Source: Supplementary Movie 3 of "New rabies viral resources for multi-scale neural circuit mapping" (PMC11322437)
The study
The authors build a set of glycoprotein-deleted rabies virus vectors (RVΔG) carrying different fluorescent and functional reporters, and test them in cultured cells and in the mouse brain for labelling and imaging neurons at several scales.

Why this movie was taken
It is part of the test of a vector encoding the calcium indicator GCaMP7f (green, brighter when calcium rises) in a living animal. A C57 mouse (mouse #09) received helper AAVs in hippocampal CA1 (Cre under a CaMK promoter, plus Cre-dependent TC66T receptor, mCherry and rabies glycoprotein), then 21 days later EnvA-pseudotyped RVΔG GCaMP7f at the same site. A glass-bottomed cannula was implanted above CA1 on the day of the rabies injection. The movie is a two-photon recording, viewed from above, on day 9 after rabies injection; imaging was done in awake, head-fixed mice, with no stimulus described. Single panel; only green is shown. Playback is 8x real time; the frame interval is not stated. Scale bar 50 µm.

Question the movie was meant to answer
Does the green signal of individual labelled CA1 cells change over time, and if so, in which cells and how?

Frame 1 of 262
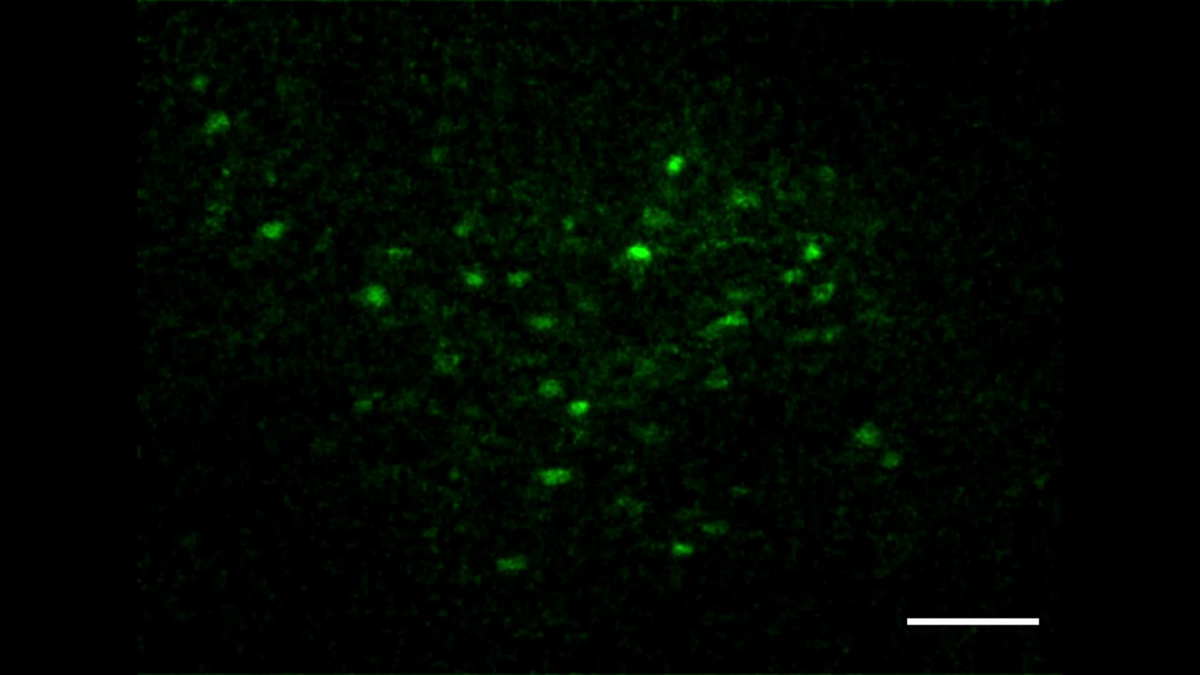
Rabies-infected neurons in the CA1 of an awake mouse are making GCaMP7f, a calmodulin-based sensor that brightens when calcium binds it. When a neuron fires, voltage-gated channels let calcium into the soma, and pumps and buffers then clear it; in other work GCaMP7f reports this as a rise within a fraction of a second and a slower decay. The EnvA-coated virus can enter only cells carrying the TC66T receptor, here CaMK-Cre-expressing cells, mostly pyramidal neurons. Helper glycoprotein then lets the virus cross to their presynaptic partners. The labelled cells could therefore be starters or local inputs, and without the mCherry channel they cannot be told apart.

A few dozen compact bodies about 10 µm across, the size of neuronal somata, are scattered through the plane, and fainter streaks between them are probably dendrites or axons. A few somata are much brighter than their neighbours, and one on the right looks dimmer at its centre, as expected if the sensor is kept out of the nucleus. The bright cells may be firing, or may simply hold more sensor or lie better in focus. The test is whether, nine days into infection, individual cells brighten and fade independently, which would show they still handle calcium.

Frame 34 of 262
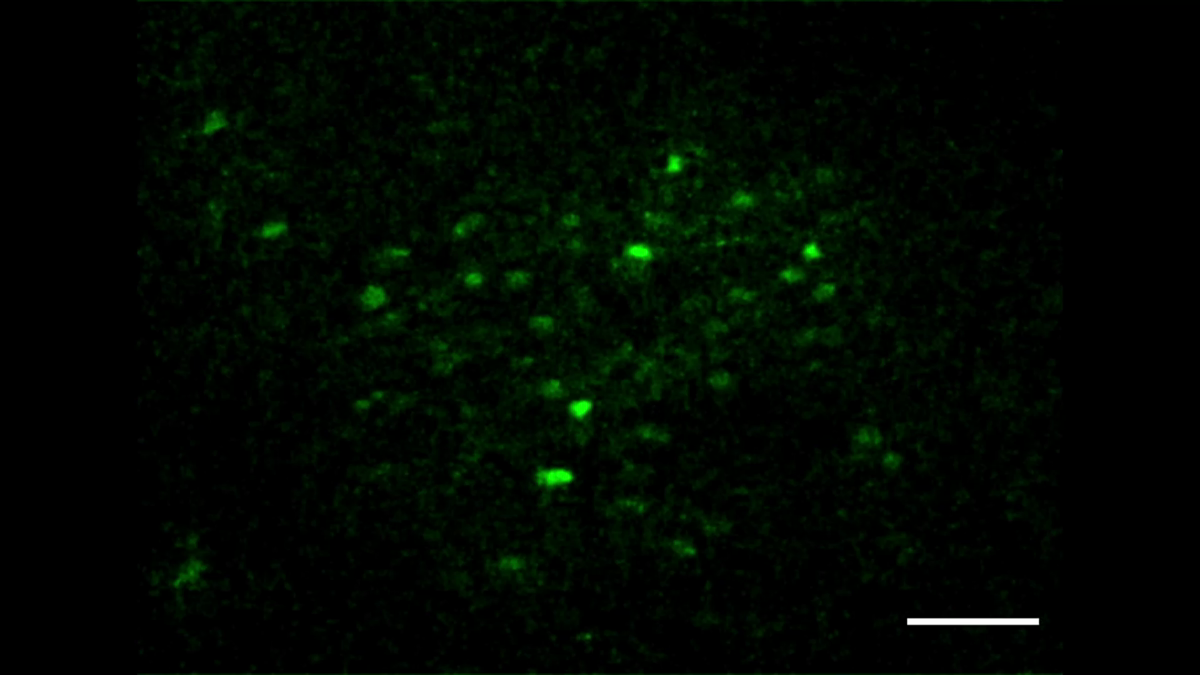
Individual labelled neurons are now changing their calcium independently. The elongated soma below the centre of the group doubles over the first half of the interval and then stays high, and the compact soma just above it climbs more slowly to about one and a half times its starting signal, while the bright soma toward the top centre barely changes. The lowest neuron rises about threefold within one frame, near frame 14, and decays over the next fifteen to twenty. An elongated profile on the right side of the group fades early, and a cell far from the group, at the lower left, becomes visible only toward the end.

Because near neighbours differ in direction and timing, a shift of the whole focal plane or a general brightness change is unlikely. Local tissue movement is harder to exclude for the isolated cell at the edge. The fast rise with slow decay probably reflects a burst of spikes followed by calcium clearance. The two sustained rises could mean repeated firing that keeps pace with clearance, or raised resting calcium in infected, stressed cells; a later fall would favour firing. Steadily bright somata may simply hold more sensor.

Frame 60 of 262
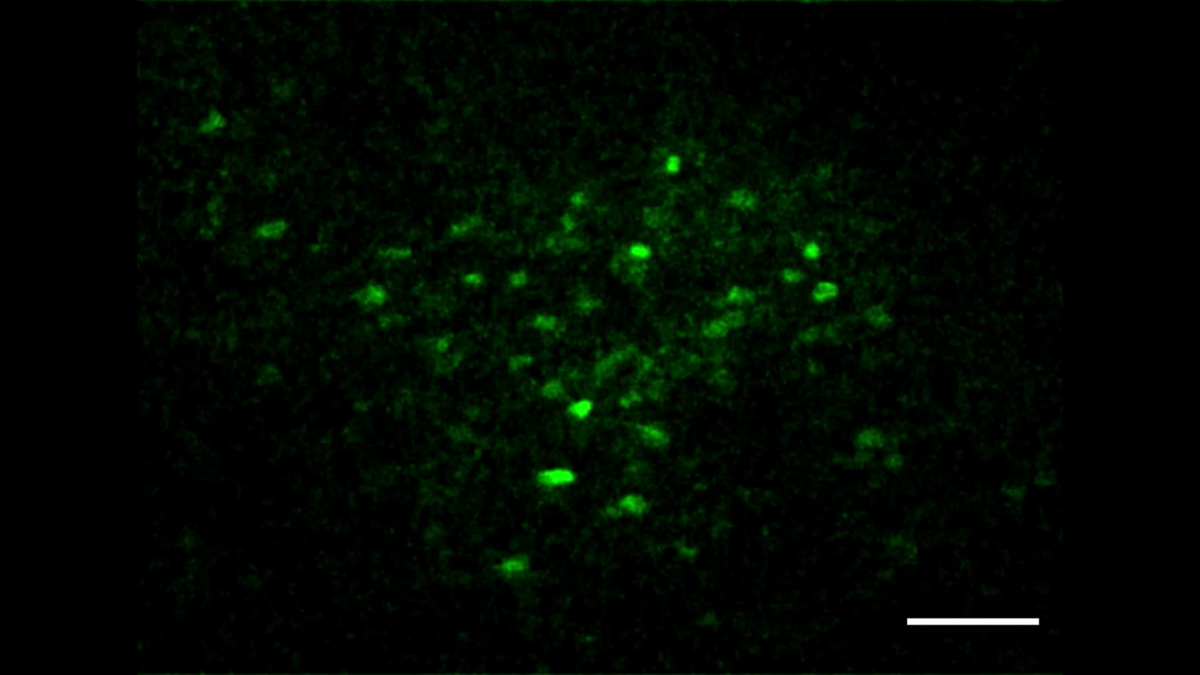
More labelled neurons join in, each on its own schedule. The lowest neuron fires again: its soma triples within one frame, near frame 57, then has lost much of that rise by the end, repeating the fast rise and slower decay of its earlier transient. The isolated cell at the lower left fades and is lost by the middle of the interval, so its appearance was a transient of about twenty frames, probably a calcium rise followed by clearance, although tissue movement could also have carried it through focus. A soma in the right half of the group brightens abruptly and partly fades. A cell low in the group, just right of the brightest elongated soma, rises more gradually and stays up. By the end, several dim somata in the lower and right parts of the group are brighter together, while the far-left cells change little.

This late overlap could reflect shared excitatory input during a CA1 population event, but a small tilt or depth shift could also contribute. One brightened soma at the right edge keeps a dim centre, consistent with a nucleus free of sensor; in other work, nuclear filling marks damaged cells [PMC5904127]. Of the two cells with sustained signal, the elongated one dips by about a fifth and recovers, and the compact one is still creeping up, so firing and raised resting calcium both remain possible.

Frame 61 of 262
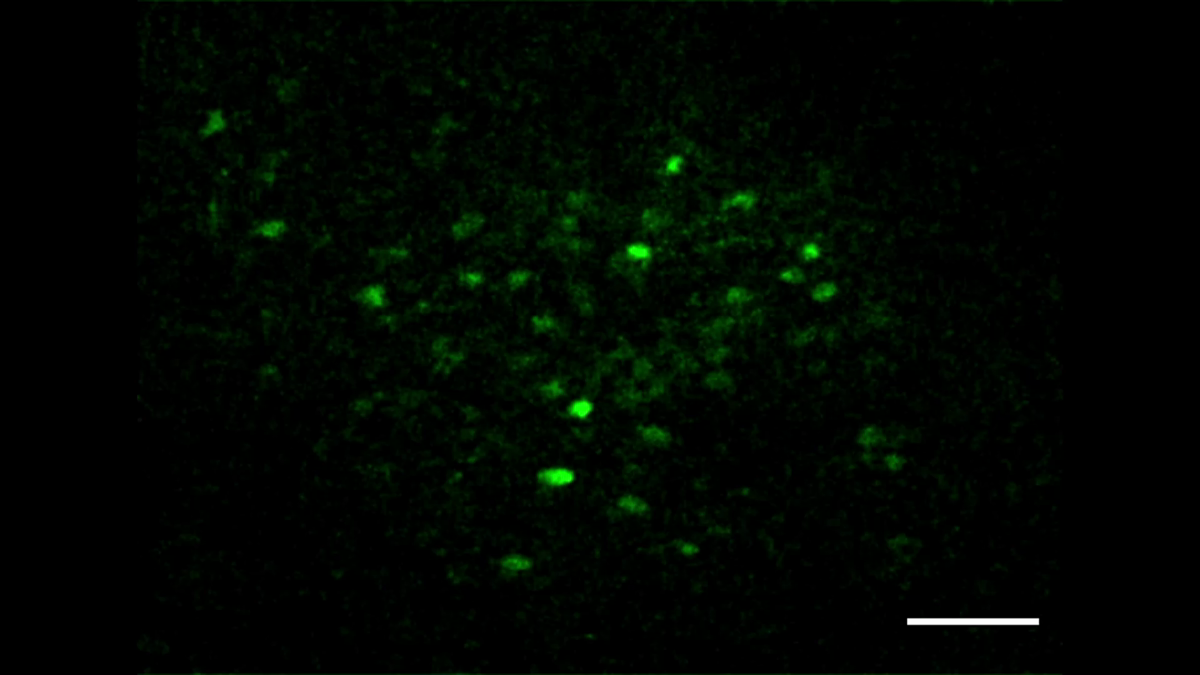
The neurons that brightened together at the end of the last interval have already dimmed, one frame later, so that shared rise was brief. The dim-centred soma at the right edge, an elongated pair beside it toward the middle of the group, and two somata low in the group all lose signal, while the brightest somata and the far-left cells hold nearly steady.

Calcium clearance after a short shared burst could explain this, since one frame may cover much of a GCaMP7f decay. A slight depth shift now looks at least as likely: the right-edge soma also loses its dim centre, as if the plane had left its nucleus, and a few faint profiles near the lower edge of the group become slightly clearer as others fade. The earlier overlap is therefore weak evidence for a population event. The sustained bright soma still has not fallen, so its cause remains open.

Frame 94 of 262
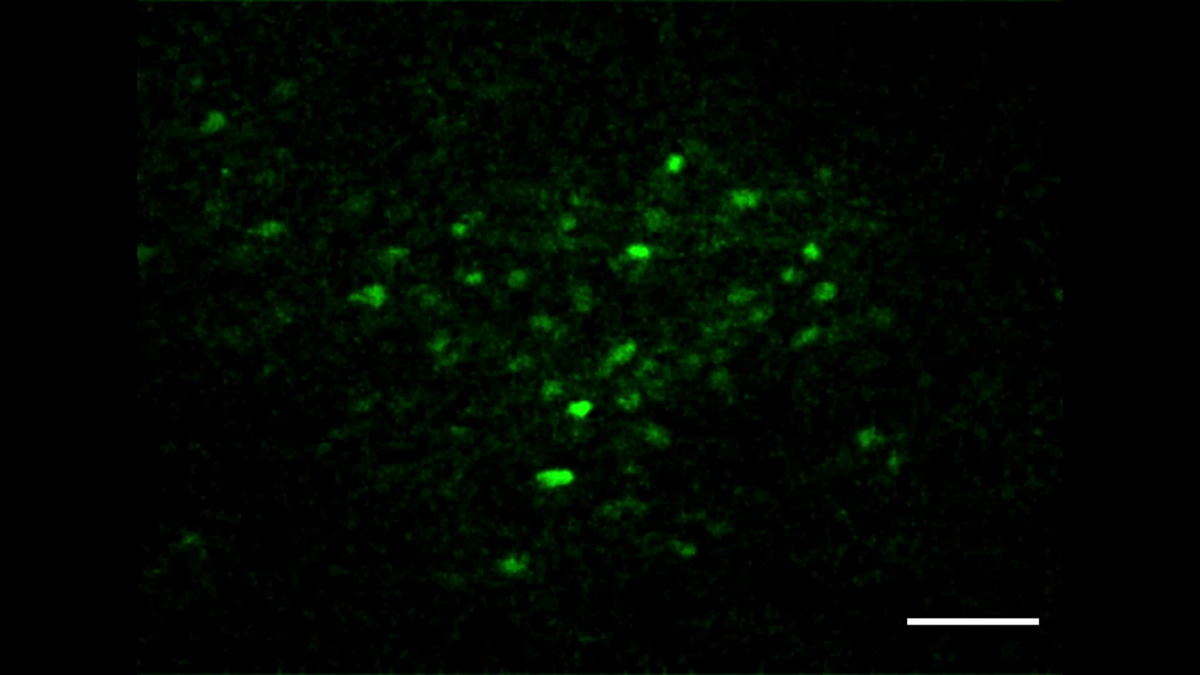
A labelled neuron just above the steadily bright soma in the centre of the group probably fires in three separate bouts. It brightens near frame 67, falls back into the haze, rises again near frame 80, declines over about ten frames, and brightens once more at the end. Its bright neighbours barely change, so movement of the whole plane is a poor explanation. Calcium entering with a burst of spikes and then being cleared fits better, and the repeats suggest this infected cell can recover and respond again.

The last rise is shared. In a single frame, near the interval's end, the lowest neuron, the larger right-margin soma, an elongated cell below it, one right of centre and one near the top brighten with the central cell, while steady somata keep their level. Common excitatory input would explain this better than movement.

Other cells act alone. A soma beyond the group's right margin brightens early and fades, and the isolated lower-right soma more than doubles near frame 85 and decays with a second small rise. A faint soma at the far lower left also appears, about 12 µm from the cell that was briefly bright there earlier, so it is a neighbour.

The steadily bright soma has not fallen, which leaves high resting calcium or abundant sensor as plausible as continuous firing.

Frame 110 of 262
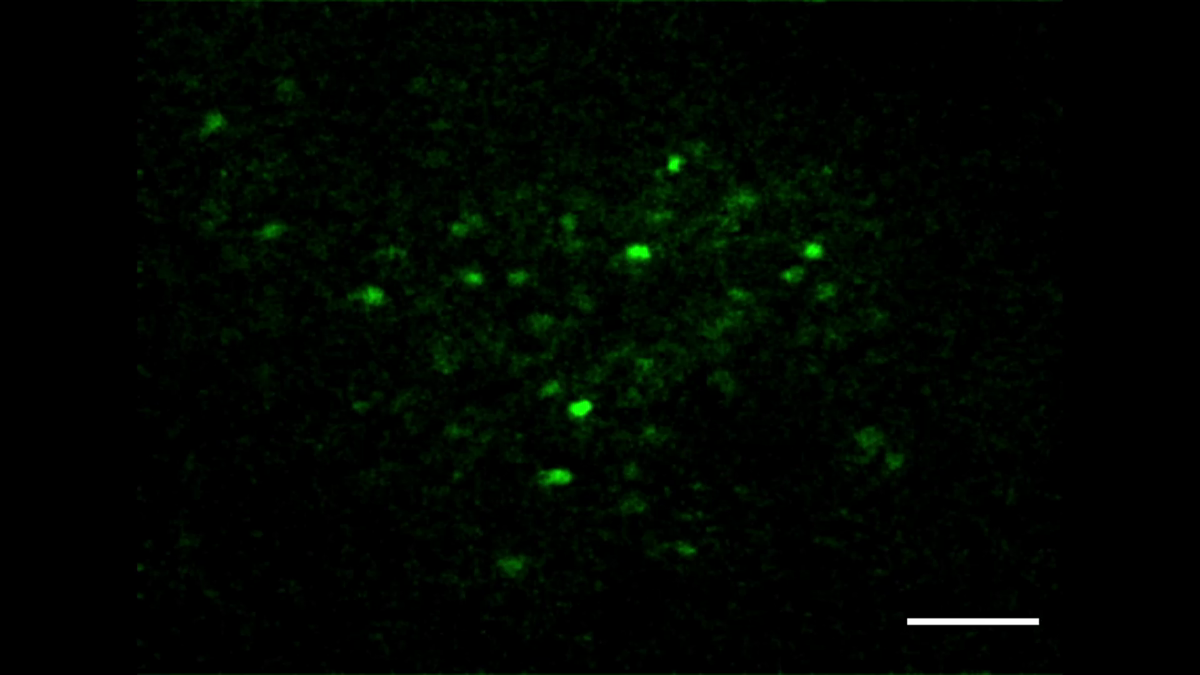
The lowest neuron probably fires a run of closely spaced bursts. Its soma, which had fallen back after its last rise, flickers up twice, reaches three times its low level near frame 99, is renewed near frame 102, then fades in steps to near its starting level. Its peak matches its earlier transients, but the signal stays up longer, as expected when repeated spikes add calcium before pumps and buffers have removed the last load.

The brain also moves during the middle of this run: displaced lines appear along the image edge, and several steady somata lose about a tenth of their signal. Movement may shape the flicker, but the neuron stays bright after the lines have gone, so it cannot explain the whole rise.

The central neuron that had just brightened peaks once more near frame 96, together with several dim neighbours, then sinks into the haze over several frames. The elongated cell near the right margin is lost sooner. These staggered falls favour clearance within separate cells.

The bright elongated soma dims slowly by about a quarter while its compact neighbour keeps its level, which suggests its calcium is partly cleared. The compact one's unbroken brightness still fits abundant sensor, high resting calcium or continuous firing; its brightest part is at the display limit, so small falls could be hidden.

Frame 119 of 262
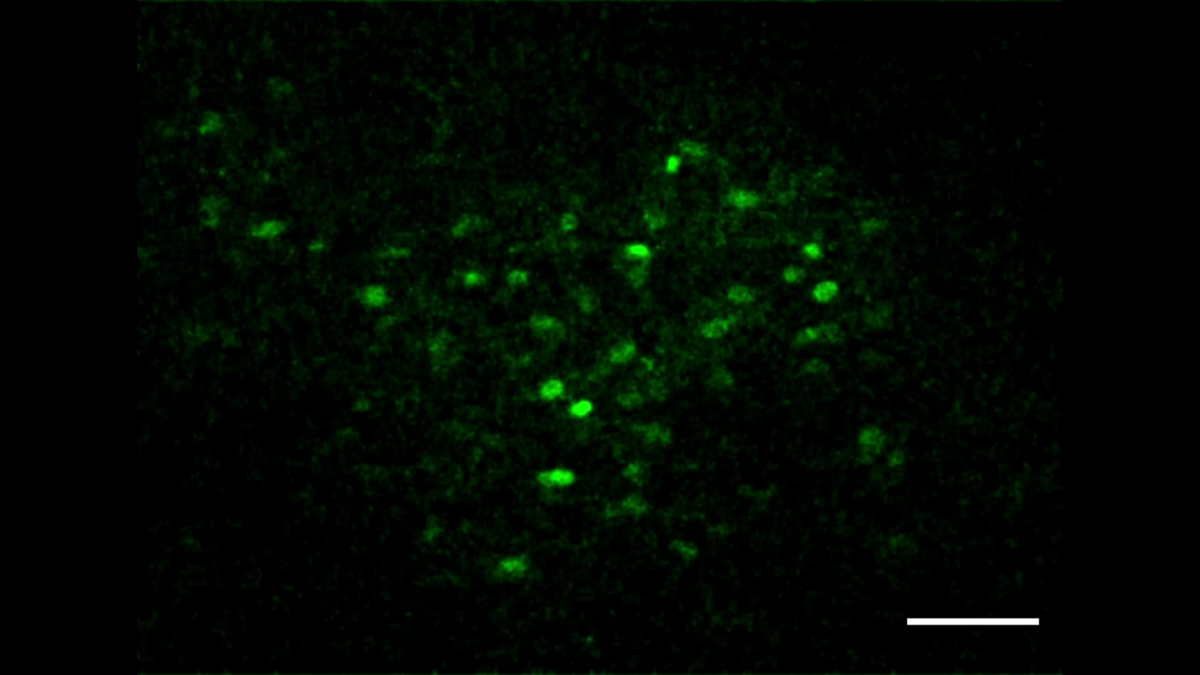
Several labelled neurons probably share two brief rises in calcium, the second stronger and wider. The soma beside the steadily bright one and another at the group's lower edge brighten slightly midway, fall back, then brighten again at the end. By then a central soma and several dim ones toward the right have joined them. Common excitatory input during a CA1 population event could do this, with calcium cleared between bouts.

The right-margin soma behaves differently: it rises at the first event, stays partly raised and is brightest at the end. Its briefly visible dim centre suggests the sensor is still kept out of its nucleus.

The brightest somata barely change and one at the upper far left dims, so a uniform gain in brightness is unlikely. The overlap is stronger evidence for shared activity than the earlier one, but a small tilt or depth shift could still bring dim cells into focus. Whether these cells fall together next will not alone separate the two.

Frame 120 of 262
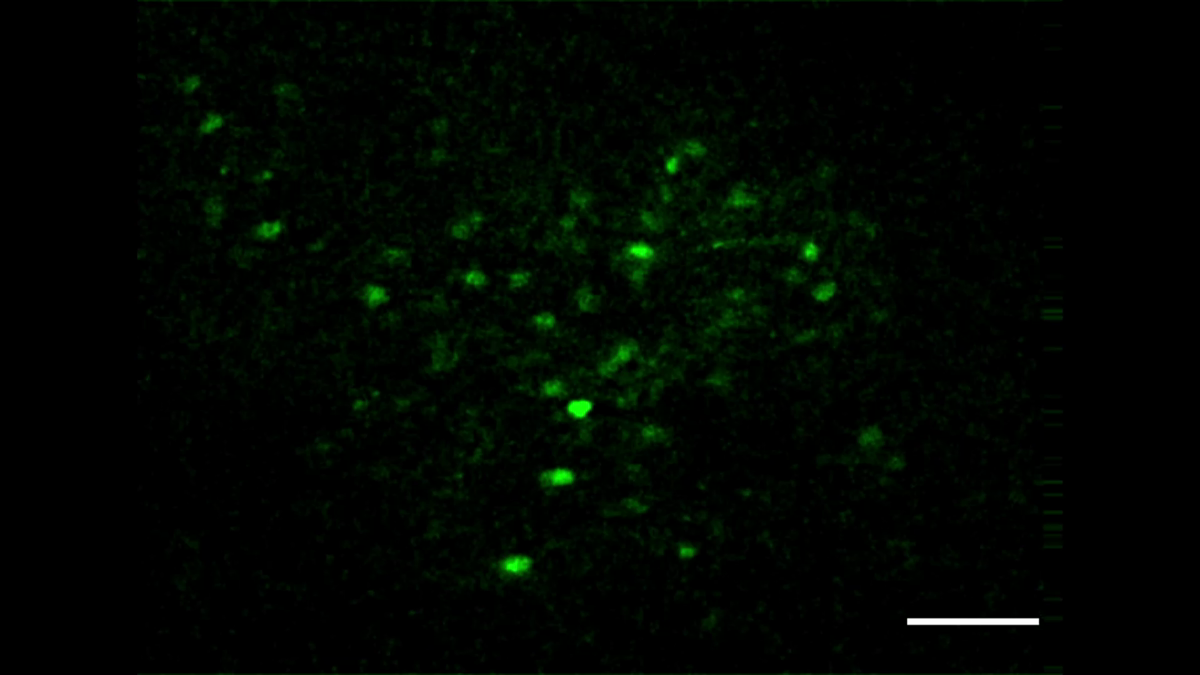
The brain probably moved relative to the focal plane within this single frame, so the shared dimming cannot be read simply as calcium clearance. The soma beside the steadily bright one, the right-margin soma and several dim neurons toward the right all lose signal, and so do cells that are otherwise constant: the bright soma near the top falls by about a quarter and a small one at the right margin by nearly half. At the same time, a thin neurite comes into view, running toward the small bright soma near the right margin, and a soma absent one frame earlier appears at the upper far left. Gains and losses across such distant cells fit a tilt or depth shift, and displaced lines along the image edge show sideways movement too, perhaps as the awake mouse moved.

The lowest neuron does the opposite, brightening by more than half after a rise one frame earlier. Continuing calcium entry fits this, though the shift may add to it.

Calcium entering the neurite during spiking could also reveal it, but its soma does not brighten. The steadily bright soma looks larger and brighter, through refocusing or added calcium.

Clearance may still contribute to the fall. The shared rise itself came before the displacement, so this movement does not rule out a population event.

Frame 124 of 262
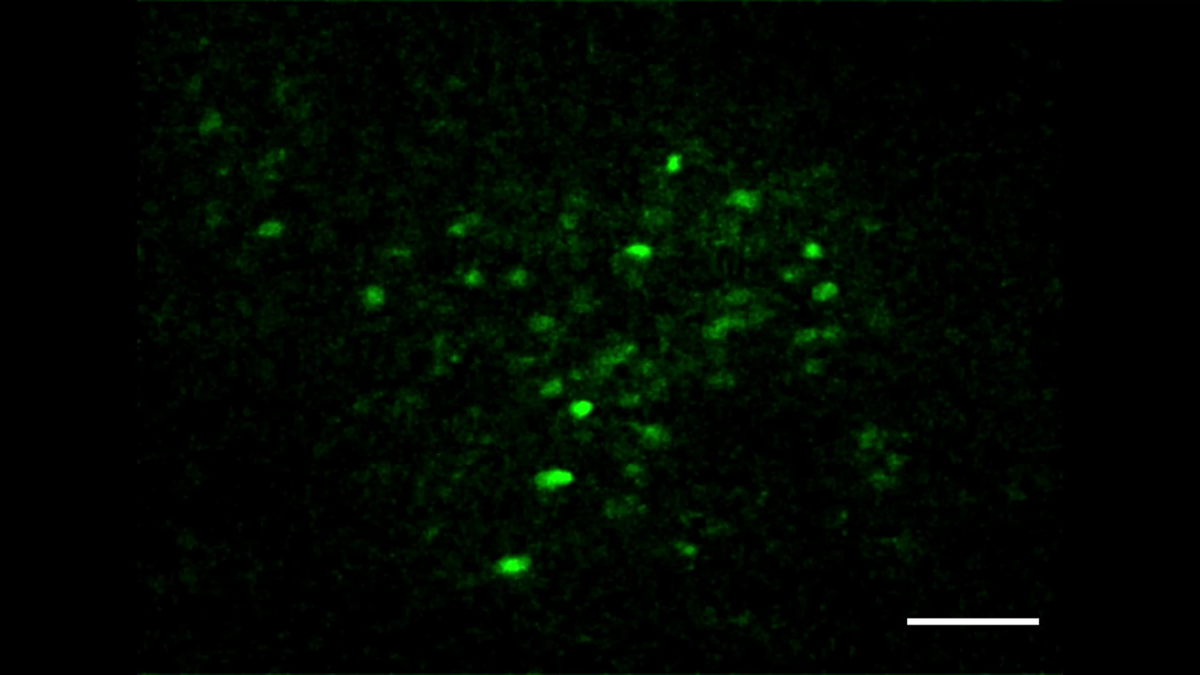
The tissue is probably still moving and settling through most of this interval, so calcium and refocusing cannot be separated for many cells. The thin neurite is lost within one frame and the upper far-left soma fades over the next two, while an elongated neuron right of centre and a soma near the top of the group become clearer at once. The displaced edge lines persist until one frame before the end and are then gone, which fits the brain returning. Renewed calcium entry in those two cells is also plausible, since both had brightened together just before the movement.

The soma beside the steadily bright one stays dim throughout, so its earlier fall could include real clearance. One right-margin soma peaks late, then breaks into faint patches, too briefly to separate a small transient from residual motion. The lowest bright neuron dips by almost half and then ends brighter than at any point in the interval; since the final view has no displaced lines, its last rise probably includes fresh firing. The steadily bright soma shrinks back to its former size, so its enlargement probably came from movement rather than added calcium; its high baseline remains unexplained.

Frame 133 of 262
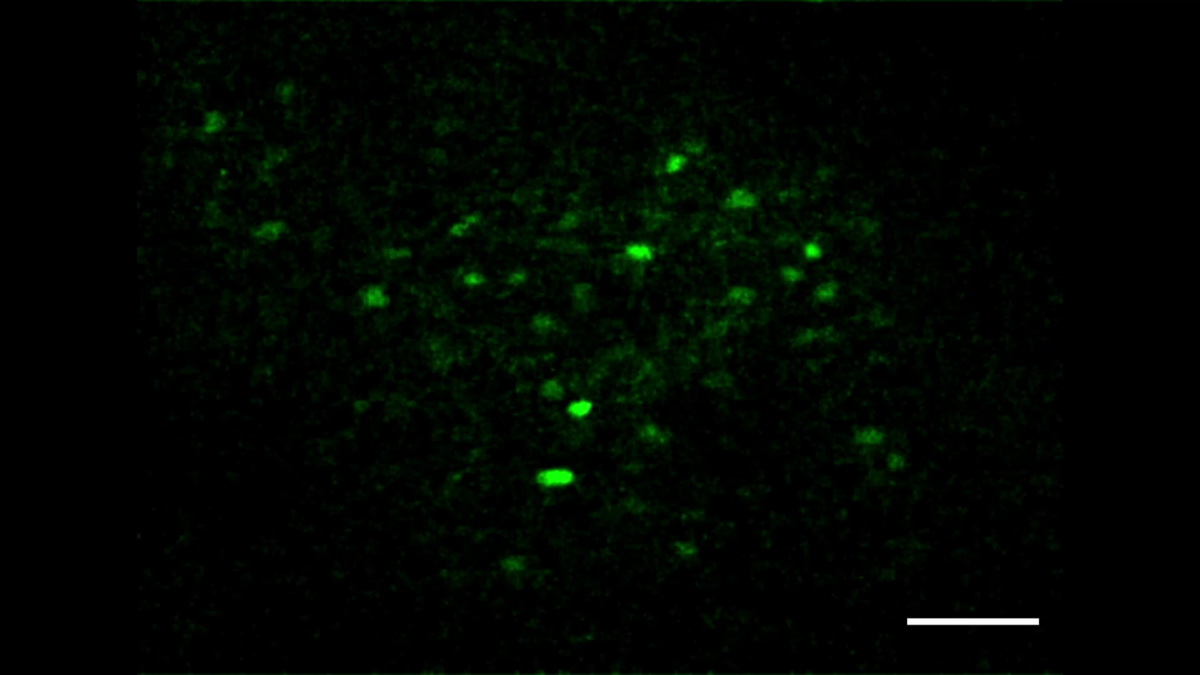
Many labelled neurons probably share a calcium rise early in this interval, two frames in, after the displaced edge lines have gone. The larger right-margin soma, the pair below it, the elongated cell right of centre, one near the top and the isolated lower-right soma all gain signal. Most dim within one frame, while steady somata barely change, so common excitatory input followed by clearance fits better than movement.

The lowest neuron is on a different course. It probably stops firing and clears its calcium: its soma dims in steps over about three frames and then stays faint, while the bright elongated soma just above it and the steadily bright one beyond hold their level and position. A change of focus should have disturbed those neighbours too, though a small local tilt is not excluded.

The isolated lower-right soma nearly triples over three frames as the lowest cell fades, then declines more slowly to a dim, compact body, as expected for a brief calcium transient. The elongated neurons through the middle of the group stay visible, flickering, then fade together near the end, as falling shared input would produce. The steadily bright soma remains unchanged, so its high baseline is still unexplained.

